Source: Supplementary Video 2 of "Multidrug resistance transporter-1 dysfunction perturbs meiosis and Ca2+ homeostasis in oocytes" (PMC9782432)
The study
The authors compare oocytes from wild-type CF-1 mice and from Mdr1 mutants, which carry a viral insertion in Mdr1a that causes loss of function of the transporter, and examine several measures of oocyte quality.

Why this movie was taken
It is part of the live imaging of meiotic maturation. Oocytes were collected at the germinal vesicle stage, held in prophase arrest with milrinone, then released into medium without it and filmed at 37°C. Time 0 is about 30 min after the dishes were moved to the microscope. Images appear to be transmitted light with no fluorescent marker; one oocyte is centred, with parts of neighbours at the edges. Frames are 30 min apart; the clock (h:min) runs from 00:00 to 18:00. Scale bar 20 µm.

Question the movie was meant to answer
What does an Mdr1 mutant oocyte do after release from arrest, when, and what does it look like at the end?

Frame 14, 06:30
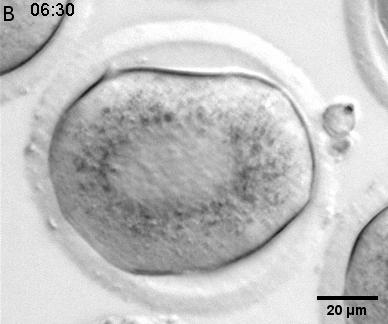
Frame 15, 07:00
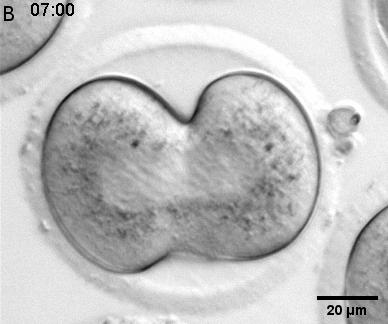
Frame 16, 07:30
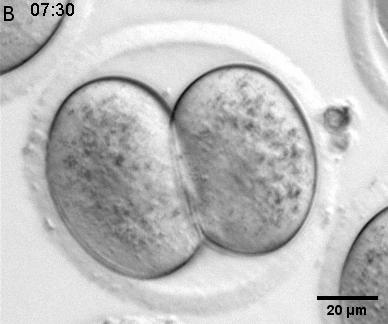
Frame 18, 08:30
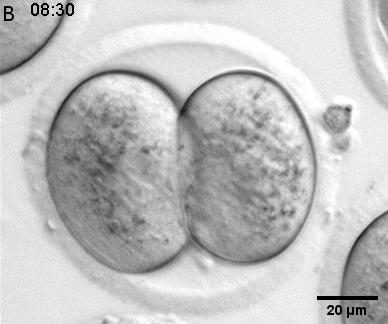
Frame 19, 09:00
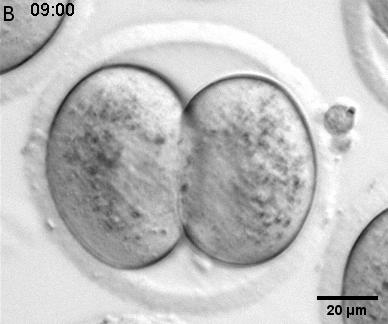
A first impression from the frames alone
Meiosis I cleavage splits the oocyte almost in half across a still-central clear zone. Frames: the granule-poor zone is central at 06:30, opposing furrows cut across it at 07:00, and two nearly equal cells lie side by side by 07:30, with no small polar body resolved. Knowledge: mouse oocytes normally move the spindle to the cortex, and an anaphase push can rescue a late one. Inference: anaphase began with the spindle central and the rescue failed or was outrun. The earlier notes put the study's wild-type division about two hours later, so early APC/C activation (a timing defect) competes with weak actin-driven transport (a force defect). One oocyte cannot link this to MDR-1.

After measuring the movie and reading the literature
Mutant mouse egg cell divides into equal halves
In the one mutant mouse egg cell filmed, a clear area that probably marks the division machinery stays near the middle and the cell then splits into two equal cells instead of shedding a tiny polar body, as the source paper itself reports.

No test of cause could be run on these films: nothing is labelled, depth is unknown, and there is one oocyte per genotype. What can be measured is the shape of the division.

A mouse oocyte normally ends meiosis I by giving away almost nothing in a small polar body. The one Mdr1 mutant oocyte filmed does the opposite. Its nucleus is gone by 00:30 and a granule-poor zone forms in the middle. From 02:00 to 06:30 that zone stays 37-40 µm long and within 2 µm of the cell's centre along its long axis, though it lies a few µm toward the upper side across the short axis. At 07:00 furrows enter from both sides, deeper above. By 07:30 there are two cells of 2400 and 2402 µm2, or 2366 and 2307 by hand, and they stay equal to 18:00. In the one wild-type oocyte the hand method gives a polar body 6% of the body's area.

The reader's main inference, anaphase with a central spindle and no rescue, fits: labelled central spindles furrow from two sides and cleave near-symmetrically, and a late run can rescue asymmetry. But the zone only stands in for a spindle, and a spindle lying against the upper or lower surface is not excluded.

The timing idea is weaker. This oocyte furrows two hours before the wild-type example, yet the paper's curves show mutants no earlier than wild type, with under 10% divided at 8 h, against 25.5% symmetric divisions. Most symmetric divisions are therefore probably not this early. Losing one Mad2 copy advances division by just 33 min.

The control adds a caution. By eye, the wild-type zone also looks near-central in projection until 08:30, reaching the cortex only at 09:00. A failed late run, as after Nampt depletion, is thus one possibility. Mutant spindles are longer and ATP falls non-significantly, but this zone is not visibly longer than the wild-type one, and Nampt-depleted spindles do move before anaphase. Raised cAMP gives equal divisions too, though prompt nuclear breakdown argues against leftover milrinone.

None of this makes the finding new. The source paper names symmetric division in its abstract, counts it in Fig. 1F, offers this film as an example, measures spindle position in Fig. 3B (not significant) and suggests actin. Wild type does it in 5.8%, so one oocyte cannot implicate MDR-1. Whether migration before anaphase or the run after it fails remains untested.

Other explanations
Causes below overlap, so their chances do not sum to one. (1) Premature APC/C activation: about 15% here. For: furrow at 07:00 versus a wild-type bulge at 09:00, with the GV gone by 00:30 in both. Against: Fig. 1D shows mutants no earlier than wild type; by eye under 10% of mutants have divided at 8 h, while 25.5% divide symmetrically, so most symmetric divisions are probably not this early (the curve's time zero is unclear, and the two percentages may have different denominators). Mad2+/- advances division by only 33 min. The zone did not move along its axis for 4.5 h, so it was not interrupted in mid-journey. No cyclin B test possible. (2) Weak actin- or myosin-driven transport: about 35%; the paper's own suggestion is perturbed actin; untested here. (3) Long spindle or low NAD/ATP blunting the anaphase run: about 25%. For: mutant spindles 46 vs 39 µm, ATP 70 vs 90 pmol but P=0.059. Against: this zone is not visibly longer than the wild-type one; Nampt-depleted spindles do move off-centre before anaphase. (4) Spindle near the top or bottom cortex and parallel to it, without protrusion, which also cleaves near-symmetrically: about 7%; depth unknown. (5) Residual milrinone or high cAMP: about 5%; raised cAMP gives equal two-cell oocytes, but GV breakdown was prompt and one search found nothing linking milrinone to P-glycoprotein. (6) Unrelated to genotype: wild type divides symmetrically in 5.8%, so one mutant cannot tell; about 20%. (7) Splice, focus artefact or two-cell embryo: under 2%; the nucleus is visible at 00:00.

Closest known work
Nearest: PMC9782432 (source, opened), which reports and counts the same phenomenon and tests central spindles in fixed cells; what is left is only a zone-position and area measurement in one published example. PMC6168559 Wei 2018 (opened by passages): labelled central anaphase spindles give two-sided furrows and near-symmetric cleavage, and late migration can rescue; differs in drugs and labels, no Mdr1. PMC7341875 Nampt 2020 (opened by passages): long spindles, low NAD/ATP and large polar bodies through lost anaphase acceleration; differs in that migration before anaphase is intact. PMC3256179 (opened by passages): high cAMP keeps chromosomes central and gives equal two-cell oocytes. PMC2082075 (opened by passages): Mad2+/- divides 33 min early. PMC6610133 (opened by passages): Mdr1a mutant mitochondrial defects; no symmetric division found in them. PMC4074394, PMC8962687, PMC11095938 (abstract openings only): large polar bodies or symmetric division with failed migration.

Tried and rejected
Early APC/C as a general cause: not supported by Fig. 1D. Zone length as a difference between the two oocytes: not clear (39 µm half-height in the mutant, about 42 µm by eye in the wild type). Texture maps did not find the wild-type zone, so its position is by eye after flattening and was not measured. Mutant cell outlines in a check failed (outer marker too small) and were redone; the a check polygons were misregistered and redone in a check. Milrinone as a P-glycoprotein substrate: no support found in one search.

